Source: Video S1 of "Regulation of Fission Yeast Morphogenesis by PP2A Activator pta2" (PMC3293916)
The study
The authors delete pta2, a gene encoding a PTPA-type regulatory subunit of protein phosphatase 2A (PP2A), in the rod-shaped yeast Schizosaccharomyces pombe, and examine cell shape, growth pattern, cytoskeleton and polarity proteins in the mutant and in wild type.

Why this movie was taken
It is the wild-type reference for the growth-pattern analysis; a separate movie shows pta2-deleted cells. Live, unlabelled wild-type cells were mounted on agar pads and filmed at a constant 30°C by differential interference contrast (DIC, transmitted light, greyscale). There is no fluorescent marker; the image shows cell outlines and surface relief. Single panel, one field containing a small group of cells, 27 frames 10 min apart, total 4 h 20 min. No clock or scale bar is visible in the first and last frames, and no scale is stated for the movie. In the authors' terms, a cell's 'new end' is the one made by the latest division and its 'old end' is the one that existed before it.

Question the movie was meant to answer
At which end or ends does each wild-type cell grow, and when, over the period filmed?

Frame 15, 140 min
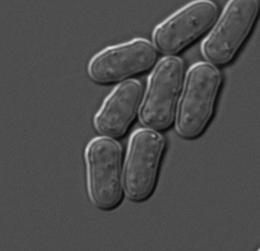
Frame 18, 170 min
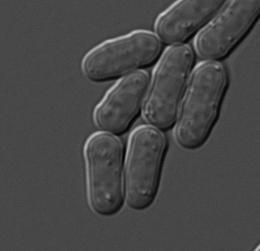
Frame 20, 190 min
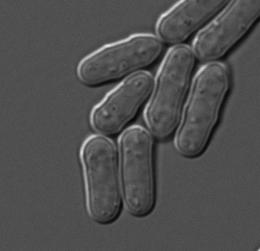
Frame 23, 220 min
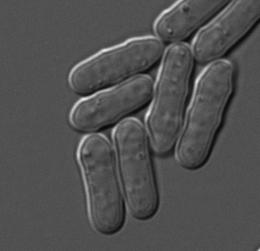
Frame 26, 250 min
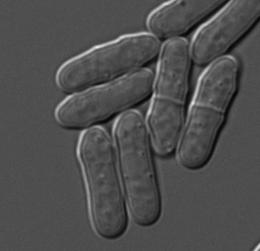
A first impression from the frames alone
New-end take-off may depend on whether a daughter inherited the mother's new end or old end. Seen in frames and scar measurements: substantial new-end growth occurs in the upper central daughter, the outermost cell's lower daughter and the leftmost daughter. If the starting cells are the sister pairs inferred at 0 min, all three inherited the mother's new end as their own old end. The two bottom daughters, which inherited the mothers' old ends, show only weak or late new-end growth. The small daughter, a fourth new-end inheritor, is unclear. Other work on polarity mutants shows that inheriting an end with a different growth history can change which end a daughter uses. A graded, wild-type version affecting NETO timing would be inference. Confinement is not a full explanation, because two of the three bipolar daughters have free old ends. The sample is very small, and the mothers' ancestry is presumed.

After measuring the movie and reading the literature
Yeast sisters' second-end growth: ancestry effect not established
In one small group of normal fission yeast, only 1 of 4 pairs of sisters clearly differed in when the freshly made end began to grow; the lean towards the twin that inherited the mother's younger end is too weak to separate from chance, size and crowding.

The test this claim most needs did not come out well: against measuring error, only 1 of 4 sister pairs differs clearly, and only for part of the cycle. Onset times also fail to separate the classes. Many uncrowded pedigrees, the decisive test, are not available.

Fission yeast usually grow first at the inherited end and later at the end made by division (new-end take-off). The first reader proposed that in wild type take-off depends on which of the mother's ends a daughter inherits.

The pedigree is sound. In 4 of 4 daughters said to carry the mother's new end an additional scar lies in the older half; in 2 of 2 others it is absent. Scars are fixed landmarks (A1's stay 28-31 px apart). The pairs assumed at 0 min are plausible on the same ground.

The growth pattern is partly there. At 210-230 min, 3 of 4 new-end inheritors had gained 13-15 px at their new ends, against 3.7 and 6.8 px in the two bottom cells. The fourth, small cell C1, had gained 7.5 px, no more than bottom cell D2 allowing for error. All six were bipolar by 260 min, and D2 had caught up. The late ranking changes with the baseline.

Sister by sister: D1 leads D2 by 8.4 px, then loses the lead; C leads A by 6.8 px, just short of clear; C1 leads C2 within error; B and D tie. The authors' arrows in Fig. 5D, on what by eye are the same cells, mark take-off in C before A, which agrees but is no replicate.

Other causes remain. The one clear difference, D1 over D2, coincides with D2 swinging aside while its own new end stays hemmed in. Birth length does not predict new-end share, and A1 grew most at an end that stayed against neighbours, so neither size nor crowding explains everything.

The nearest known result is in the source paper: all 37 bipolar pta2-deleted daughters contained the previous scar. Wild type is pooled there. Rax1/Rax2 work describes memory of growth; fic1-deleted cells may show the opposite bias. A wild-type split by ancestry was not found in the passages and searches made.

Verdict: what is seen is readable ancestry and a weak lean in one colony of four mothers and six visible daughters. Cause and mechanism are untested. A graded dependence on how much the inherited end had grown fits 4 of 4 mother-daughter ranks, but post hoc.

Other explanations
1) Chance NETO variability plus landmark error (leading, about 0.45). For: 3 of 4 sister differences are within error; wild-type new-end error bars in Fig. 5G are wide. Against: D1 against D2 at 210-230 min.
2) Confinement at the new end (about 0.2). For: C2 and D2 butt against C1 or D1, and D1's surge, the only resolved difference, follows D2 swinging aside at about 190 min. Against: A1 grows most at a new end that stays against neighbours; A and C start facing each other. Not measured as force or contact.
3) Birth size and age (about 0.1). For: C1 was smallest at birth (62 px) and late; B2 is 10-20 min older. Against: across 6 daughters new-end share does not follow birth length (rho 0.09; mid-cycle gain rho 0.2, p 0.70).
4) Inheritance bias (about 0.3 as a real wild-type effect, which need not dominate here). Within it, the extra scar and the end's history are confounded in 4 of 4 cells; the paper says how the scar contributes is not clear.
5) Wrong pedigree: below 0.05 for the second generation (divisions seen), about 0.1 for the pairs at 0 min.

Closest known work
Nearest: PMC3293916 (source, opened): same sign, but all-or-none and in pta2 deletion; wild type not split. 
PMC13741952 (opened in passages): Rax1/Rax2 and Ras1 give a memory of growth that sets old-end dominance; cites precocious bipolarity in gef1-deleted daughters inheriting a non-growing end (Hercyk 2019, not in the open collection). It compares growing with non-growing ends; in the passages read wild type was not split by inherited end. 
PMC3475658 (opened in passages): wild-type NETO averages 75 min; in fic1 deletion nearly 70% of daughters failing NETO were the 'younger daughter', undefined in the passages read; if that means the new-end inheritor, the sign is opposite. It also links slow cytokinesis to late new-end growth in tea1-for3 cells, which would act on both sisters. 
PMC5478097 (opened in passages): old-pole lineages do not age; new-pole lineages inherit birth scars; no NETO comparison found. 
PMC11602027 (opened in passages): inheritors of non-growing ends misplace growth in tea1 rgf1 mutants. 
Left as new: only the untested possibility of a graded version in wild type.

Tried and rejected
Error simulation on sister pairs: 3 of 4 unresolved, which lowered my first verdict. Breakpoint fits of onset: too wide, no class split, and tip rounding after separation pulls onset to birth. A strict two-class split: rejected, since C1 matches D2 at 210-230 min and D2 catches up. Late ranking: changes with the baseline. Automatic tips: confused by neighbours. Automatic scar finding in mothers: one wrong jump (D at 60 min). Birth length as predictor: no correlation. Confinement as sole cause: A1 speaks against it. Video S2 as replicate: uninformative. Further searches found no wild-type NETO comparison by end ancestry.

